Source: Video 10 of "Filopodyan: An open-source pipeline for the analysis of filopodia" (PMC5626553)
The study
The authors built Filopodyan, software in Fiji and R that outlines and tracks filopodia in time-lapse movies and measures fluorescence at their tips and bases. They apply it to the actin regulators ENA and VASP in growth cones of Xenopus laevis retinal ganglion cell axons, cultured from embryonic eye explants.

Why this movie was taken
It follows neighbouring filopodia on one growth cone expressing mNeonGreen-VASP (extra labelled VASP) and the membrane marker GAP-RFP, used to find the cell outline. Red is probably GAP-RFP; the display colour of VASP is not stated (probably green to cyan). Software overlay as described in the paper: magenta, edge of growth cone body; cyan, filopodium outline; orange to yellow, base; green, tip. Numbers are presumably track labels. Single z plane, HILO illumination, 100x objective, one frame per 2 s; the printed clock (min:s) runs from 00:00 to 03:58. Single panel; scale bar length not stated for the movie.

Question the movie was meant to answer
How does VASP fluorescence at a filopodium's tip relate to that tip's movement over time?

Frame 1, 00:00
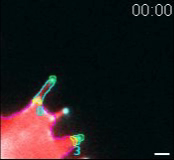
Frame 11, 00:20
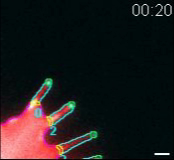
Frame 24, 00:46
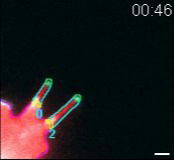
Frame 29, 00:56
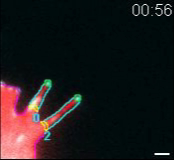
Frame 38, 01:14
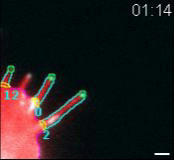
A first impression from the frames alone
Only the two long-lived filopodia have a stationary basal VASP patch. Seen: filopodia 0 and 2 stay in view through almost the whole movie, and each has an elongated VASP patch near its base that hardly moves while edges pass over it. No comparable lasting patch is evident at 3, 12, 14 or 15, which leave, fade, merge or retract sooner. The notes treat the patches as possible adhesions but do not link them to lifetime. Inference: a VASP-containing adhesion at the root may decide which filopodia last, so basal VASP could predict survival better than tip VASP predicts speed. The sample is tiny, and 3, 12 and 15 lie near the field edge, so lifetimes are partly censored.

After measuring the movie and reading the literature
Fixed VASP patches don't show which filopodia last
Two neighbouring growth-cone filopodia carry VASP spots that stay fixed while the cell edge moves over them, resembling known shaft adhesions, but the movie cannot show that such spots make filopodia last, because none of the four comparison filopodia is seen to die by retraction.

The lifetime claim cannot be tested here. It needs patch-free filopodia that are seen to die, and the movie has 0 of 4. Filopodium 3 is growing when it sweeps out of view. Filopodium 12 fades at the left edge. Filopodium 15 is still present in the last frame. Filopodium 14 grows until frame 70, swings against filopodium 2 and disappears at frame 72, while red across filopodium 2's shaft rises briefly: probably a merger. Filopodium 0 was itself almost swallowed by the veil near frame 48 and emerged under the same label.

The patches themselves are real, in 2 of 2 long-tracked filopodia. With a measure that suppresses the software overlay, patch 0 keeps its place to 1-2 pixels over frames 1-66 and patch 2 to 1.5 pixels over frames 1-90, about 0.1 um, without drift (scale). The edge swings 1.5-2 um and passes over both. Figure 6H shows them without overlay. Patch 2 always exceeds the nearby shaft, but exceeds the cell body in only 10 of 12 time windows; patch 0 does so in 6 of 6 early windows and 2 of 6 late ones. Patch 0 therefore largely fades at two minutes, yet filopodium 0 is still there two minutes later.

Fixed spots also appear in 2 of 5 other movies: one in Video 6 (VASP) and one in Video 5 (ENA). A second Video 6 spot drifts, and Video 8 shows none clearly on a filopodium lasting four minutes. In Video 5 the fixed spot remains when only a stub is visible at it. These cases do not favour a simple survival rule, though they are few and partly a different protein.

My inference is that these are VASP-containing shaft or basal adhesions (about 70%). Anchorage is favoured by their fixed position beside rearward-moving red features (by eye). No adhesion marker was imaged, so a bundle-root pool of overexpressed VASP remains possible. PMC4167701, the nearest paper opened, describes shaft adhesions overrun by cycling lamellipodia and states that they recruit VASP.

The source paper displays the patches in Figure 6 but analyses tips and pre-formation bases; I found no mention of stationary basal VASP or lifetime in the passages read. Others link lifetime to basal myosin IIA (PMC6689027, abstract only). What is left is one more example of a known kind of structure and an untested prediction.

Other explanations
1. VASP at the root of the actin bundle, not an adhesion (about 20% for identity). For: no adhesion marker; a drifting spot in V6. Against: the two patches here do not move with the rearward-moving red features.
2. Thick cytoplasm, or overlay or compression artefact (together under 10% for identity). Against: patches visible without overlay in Figure 6H and as cyan-white, not red. For: min(G,B) is at body level in some windows, and R is near its ceiling so local thickness cannot be judged.
3. Separate question, causal: a basal VASP adhesion prolongs life (about 10%, not excluded). For: both filopodia longest in view have patches. Against: n = 2; 0 of 4 comparators shown to die by retraction; filopodium 0 outlives the bright phase of its patch by two minutes; V8's 4-min filopodium shows no evident fixed basal ENA spot; in V6 the long curved upper filopodium is visible in first and last frames without an obvious basal spot, by eye only and dim; in V5 the fixed ENA focus is still there at frame 81, when only a stub is visible at it, although loss of focus cannot be excluded.
4. Reverse direction: filopodia that stay put have time to mature an adhesion. Not separable; both patches are present from the first frames.

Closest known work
Nearest opened: PMC4167701 (passages): filopodia shaft adhesions in fibroblasts, overrun by advancing lamellipodia and maturing with local protrusion-retraction cycles; its introduction says shaft adhesions recruit talin, paxillin, VASP, vinculin. Same: shaft spots, VASP content, cycling edge. Differs: beta3-integrin in fibroblasts; adhesion maturation, not filopodium lifetime. Left as new: only an example with VASP in Xenopus growth cones.
PMC6345628 (opened): VASP among filopodial proteins, strongly at tips; p130Cas and stiffness affect filopodium stability. Differs: myosin-X filopodia, tip adhesions.
PMC6689027 (abstract only): filopodium lifetime correlates with myosin IIA filaments at the base; different protein and cell.
PMC3012734 (opened): stable and unstable growth-cone filopodia on patterned laminin; Ena/VASP suggested only.
PMC11006392 (opened): same cell type, ENA and TOCA-1; no basal patches found in the passages.
Lead from memory only: Steketee and Tosney on growth-cone filopodial basal, shaft and tip adhesions; my search did not retrieve it.

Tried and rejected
Comparing lifetimes of 0 and 2 with 3, 12, 14, 15: rejected, all comparators censored or probably merged. Whole-field search for persistent spots: patches 0 and 2 dominate early, later windows fill with overlay aliasing. Peak tracking in V6: y jumps between 432 and 459 when tip or edge enters the box, so the kymograph is used. V6 lower-right spot: drifts, x 858 to 821 and back to 842. Speed of rearward red features: seen, not measured. V6 lifetime comparison: not done quantitatively, because the overlay marks only new filopodia and the body saturates in the brightened view.

